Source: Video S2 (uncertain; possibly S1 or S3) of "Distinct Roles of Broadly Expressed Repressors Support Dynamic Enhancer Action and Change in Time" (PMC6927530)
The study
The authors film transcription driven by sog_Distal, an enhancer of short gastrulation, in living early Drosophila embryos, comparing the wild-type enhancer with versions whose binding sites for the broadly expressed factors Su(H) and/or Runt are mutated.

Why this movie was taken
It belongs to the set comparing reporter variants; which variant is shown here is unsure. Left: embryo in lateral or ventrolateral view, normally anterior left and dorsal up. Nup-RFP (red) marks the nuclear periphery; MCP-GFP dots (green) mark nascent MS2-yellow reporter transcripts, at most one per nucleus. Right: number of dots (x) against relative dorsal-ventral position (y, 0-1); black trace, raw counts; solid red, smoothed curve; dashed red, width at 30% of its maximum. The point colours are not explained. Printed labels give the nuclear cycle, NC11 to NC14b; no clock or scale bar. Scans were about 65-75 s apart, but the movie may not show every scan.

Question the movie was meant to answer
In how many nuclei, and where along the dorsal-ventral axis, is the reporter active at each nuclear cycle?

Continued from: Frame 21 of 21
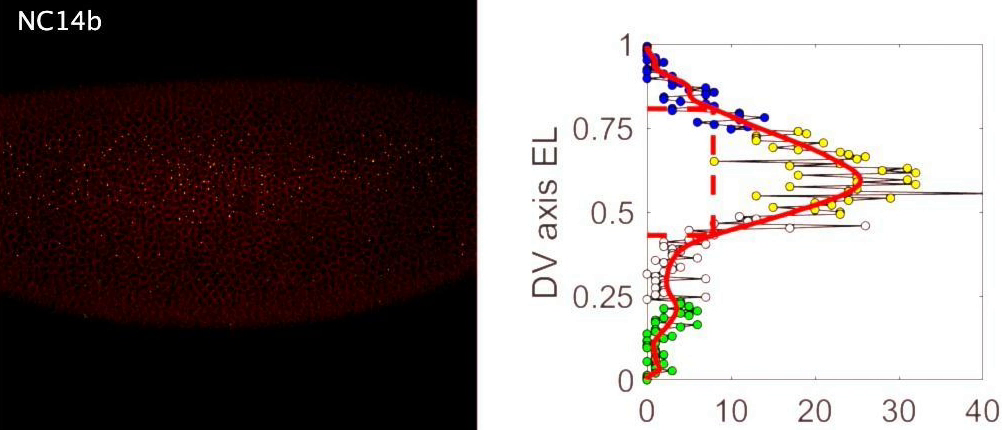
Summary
In this syncytial embryo, the enhancer reporter is repeatedly switched on in interphase, reset by mitosis and finally confined to a lateral band. There is no clock, so times are nuclear cycles and frames. Dorsal and Zelda probably activate it, though neither is imaged. In NC11 (frames 1-2), MCP-GFP dots were sparse, with a smoothed maximum near 5, but brightened just before division. After each following mitosis, ventral nuclei restarted first and lateral ones joined: frames 5-6 in NC12, 9-11 in NC13 and, weakly, 16-17 in NC14. Late in NC13 (frame 12) lateral counts reached about 24 as ventral counts fell. When Nup-RFP rims collapsed at division (frames 3, 13-14), activity fell to a floor of about 3, much of it probably background; frame 7 is also mitotic, but its dots were probably not registered. In NC14, ventral nuclei went silent without mitosis (frames 17-18), most likely through Snail repression. By frame 21 both borders had moved inward around a core still near 25.

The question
Partly answered. The smoothed maximum per DV position was about 5 in NC11, 11-12 in NC12, 24 in NC13 and 26 in NC14; total active nuclei are not given. Position is clear later: NC13 activity spanned nearly the whole flank (about 0.04-0.89, frame 11), and NC14 activity narrowed from 0.36-0.85 (frame 18) to 0.43-0.81 (frame 21). NC11 and NC12 limits are unreliable because of low counts, background and early mitosis at the margins (frames 1, 6). Widths during mitosis (frame 14) are not expression domains. The variant is not labelled. The first companion movie, probably wild type, peaked lower (about 12 in NC13, 14 in NC14) and over a narrower span in NC13 (about 0.08-0.57). More active nuclei here, and the dorsal expansion known for Su(H)-site mutants (PMC11545809), would fit a Su(H)-site mutant, but embryo rotation differs and each movie is one embryo.

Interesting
First, ventral loci restarted before lateral ones after three mitoses. Ventral nuclei also divided earlier, so part of this is timing; yet dorsal-margin nuclei divided early too and stayed nearly silent, so Dorsal input probably matters. Whether its concentration sets the delay is less certain: exporting Dorsal in NC13 did not change sog reactivation time in NC14 (PMC11993255). Imaging Dorsal together with MS2, aligning each nucleus to its own mitotic exit, would test it.

Second, ventral nuclei briefly fired in early NC14 before falling silent (frames 16-18). Snail may need to reaccumulate after division before it can repress. I am confident of the loss, moderately of Snail; exporting Dorsal in NC13, which lowers Snail, delays sog repression in NC14 (PMC11993255). The weaker NC13 loss began while ventral rims were still open, but may be mitotic. Filming the reporter in *snail* mutants, or with labelled Snail, would tell.

Third, the dorsal border retreated in late NC14 (frames 18-21), and dots dimmed in the last frame. Low Dorsal may no longer overcome a broad repressor, or activator support may wane. My confidence is low: the shift is small and uneven, and bleaching or focus could contribute. Repeat embryos, per-nucleus intensity traces and Runt- or Su(H)-site mutants would separate these.

